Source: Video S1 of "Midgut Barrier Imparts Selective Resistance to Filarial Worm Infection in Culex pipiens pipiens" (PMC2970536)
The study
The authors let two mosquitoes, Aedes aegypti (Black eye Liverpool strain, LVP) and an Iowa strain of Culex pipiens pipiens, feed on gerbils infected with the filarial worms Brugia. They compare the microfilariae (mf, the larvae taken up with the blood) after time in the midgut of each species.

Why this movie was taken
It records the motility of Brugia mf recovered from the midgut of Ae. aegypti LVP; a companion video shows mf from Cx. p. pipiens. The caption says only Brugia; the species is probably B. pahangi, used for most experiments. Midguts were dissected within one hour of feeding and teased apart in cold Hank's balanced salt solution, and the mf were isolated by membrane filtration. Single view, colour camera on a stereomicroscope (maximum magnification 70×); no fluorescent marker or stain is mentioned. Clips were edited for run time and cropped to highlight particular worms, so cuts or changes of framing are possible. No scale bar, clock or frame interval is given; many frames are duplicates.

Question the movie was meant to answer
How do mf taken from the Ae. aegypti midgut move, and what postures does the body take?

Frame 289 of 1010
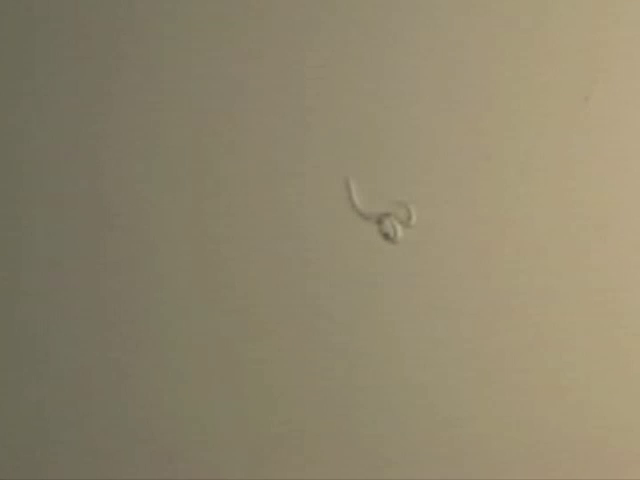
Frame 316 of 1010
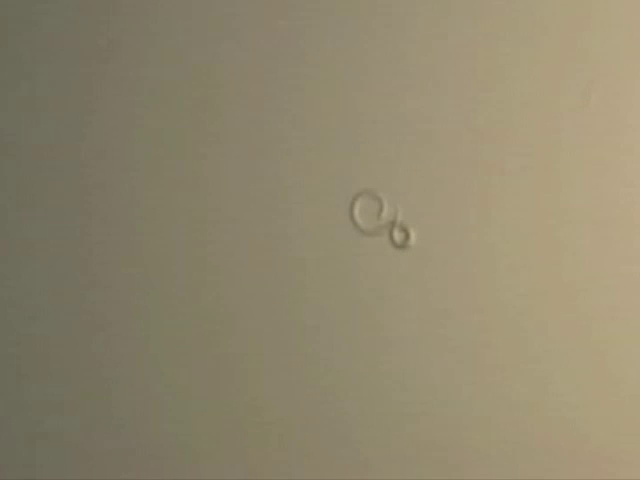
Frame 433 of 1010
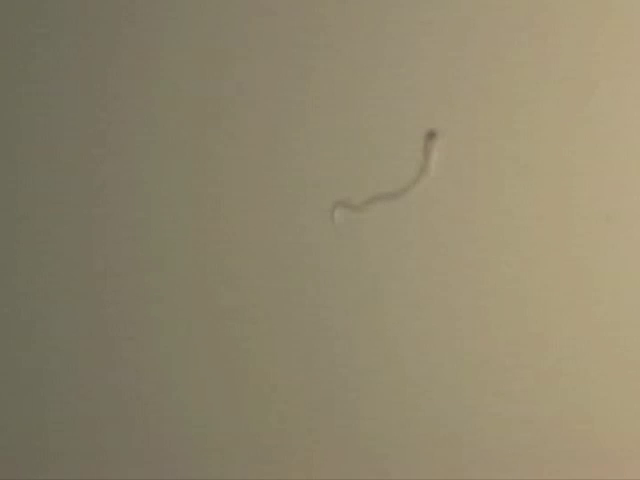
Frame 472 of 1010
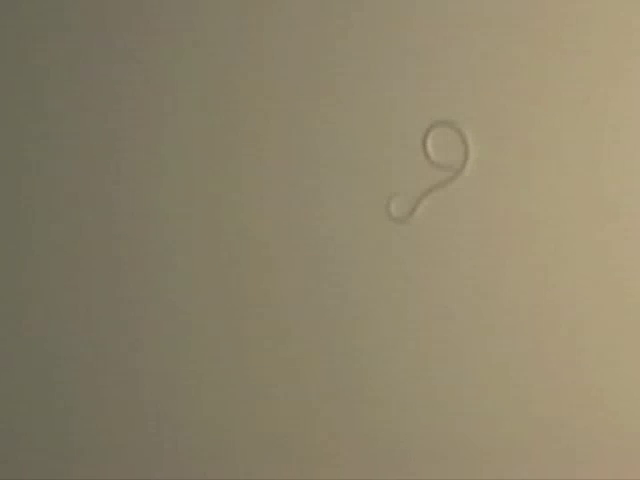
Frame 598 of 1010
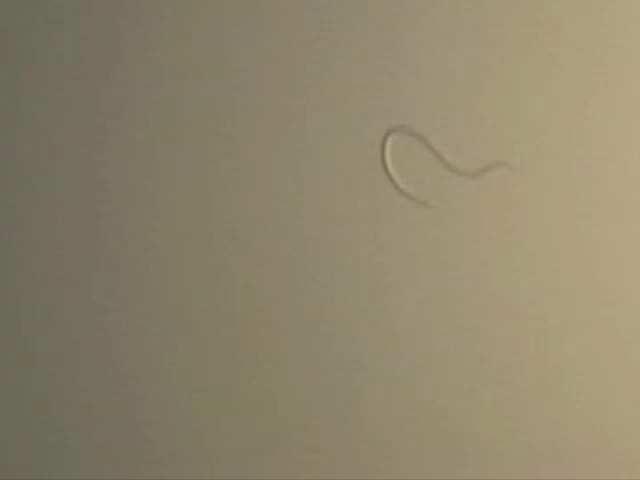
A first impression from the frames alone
A tight loop appears to travel along the body and always in the same direction. In two separate episodes a loop forms at the large-stroke end, is next seen within the body with a free arm on each side (289, 692, 739), then sits at the fainter end (316, 775, 778) and unwinds there (straight by 346, loosening at 807). That is not simple coiling and uncoiling in place. Inference: a slow wave of sustained one-sided contraction passes down the body, or the larva threads itself through its own loop. A moving constriction could be used to push along a sheath or to escape from one, but no sheath is resolved, so that function is speculation. The same direction in both episodes argues against random tangling. The second passage is partly hidden by a dark clump (663, 721, 749), so continuity there is less certain.

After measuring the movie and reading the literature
Tight loop moves along a worm larva's body
In a film of one filarial worm larva, one tight loop can be followed without a break from the broad, actively swinging end to the thin end, and three more partly hidden passes appear to go the same way, which resembles an extreme form of the head-to-tail bending already described for these larvae.

One larva passes a tight loop along its body, and this can be followed without a hidden stage in one of four passes. In that first episode the broad, actively swinging end hooks and closes on itself at frames 257-261, and the rest of the worm is drawn in. From 279 the broad end reappears on the far side, and until about 301 every kept frame shows a compact coil with a free arm on each side. By 303-315 only the broad-end arm is free; the last loop slides off the thin, faint end by 345. The broad-end arm grows from 0 to about 90 px while the other falls from 90 px to 0, so the estimated coil centre moves from 0.3 to 0.7 of body length.

The reader's second episode is two passes (621-719 and 699-813), and a further one runs from 917 to 1001. All look broad-to-thin, but each goes through a ball or clump where the ends cannot be told apart. Four of four in one worm is suggestive only (p = 0.125), so 'always in the same direction' is not established. Several measurements cut against a smooth slide: the tail arm regrows during episode 1 and in the second passage, the coil centre steps back in each measured pass, the tail tip re-emerges at 323-331, and one head coil (315-341) opens in place.

The cause is untested. The likeliest explanation, at about 0.65, is the ordinary bending wave carried to an extreme. Uncrossed strokes in the same movie lean toward the faint end (15 frame pairs against 4), but that test is coarse and its end labels fail in at least one run. A tracking study of Brugia malayi microfilariae says bends generally start at the head and propagate to the tail, and lists omega turns and self-occlusions. In C. elegans the omega-turn pulse also travels tailward. A larva pulling itself through its own loop is not excluded. Nothing here bears on sheath escape.

The Culex-derived worm in the companion movie mostly holds angular bends and forms a loop only as the clip ends, so it is no clean negative. The source text found mentions only sigmoidal thrashing. Its Figure 1C shows a fixed Aedes-derived larva with one mid-body loop and an arm each side, unremarked. The posture is therefore in the paper; what remains is a single well-seen instance of a closed coil changing place along the body, a new case of a known kind.

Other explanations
(1) The larva pulls or threads its body through a self-crossing (loop held, body sliding): about 0.15. For: tail tip re-emerging at 323-331 and tail arm regrowing at 281-293 show some sliding. Against: no resolved over/under crossing. Cannot be separated from a travelling bend without depth.
(2) Whole-body coiling into a ball with the head simply the first end out, no loop travelling: about 0.12. For: passes 2a and 3 go through a ball and 2b through a clump, and a head coil opens in place at 315-341. Against: episode 1 shows the two-armed coil shifting.
(3) Separate loops opening at one end and forming at the other: about 0.05. For: two loops coexist at 315-339 and 701-719. Against: in episode 1 one mid-body coil is present in every kept frame 279-301.
(4) Edit or projection artefact: about 0.03. Out-of-plane motion foreshortens the arms. No whole-frame jump was found, but a cut against this uniform static background could escape that measure, and the clip was edited for run time; continuity in episode 1 rests on shapes following on by eye. 
Sheath escape or pushing: unsupported; no sheath is resolved.

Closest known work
NEAREST, opened: PMC11161659 (BrugiaTracker): B. malayi mf show body bends, omega turns and self-occlusions, and 'a bend generally originated at the head region and propagated along the body to the tail region'. Same: microfilaria, self-crossing, head-to-tail bends. Differs: passages read do not describe a closed or multi-turn loop passed along the body; not midgut-derived; authors say curvature maps and wave speed have not been extracted for B. malayi. Left as new: only that a closed coil, not just an open bend, can be seen changing place along one midgut-derived larva.
PMC5030097 (opened by keyword): C. elegans coils are a body wave plus a head-curvature pulse; the omega-turn pulse propagates head-to-tail. Differs: crawling on agar, other species.
PMC3391229 (abstract only): curvature wave generated in the head travels backwards in C. elegans.
PMC6161340 (opened by keyword): B. malayi exsheathment in mosquitoes; no loop motion in passages read.
PMC2970536 (source, opened): the posture in Fig 1C, no dynamics.

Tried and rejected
Automatic skeletons of coiled frames gave false branches, so arms were marked by hand. Frame differences found no identical kept frames, which in recompressed video does not rule out duplicates. One centreline script returned nothing and was rewritten. Contrast as an end marker failed at 255-257. Searches for loop sliding, coiling and exsheathment movements found nothing closer.

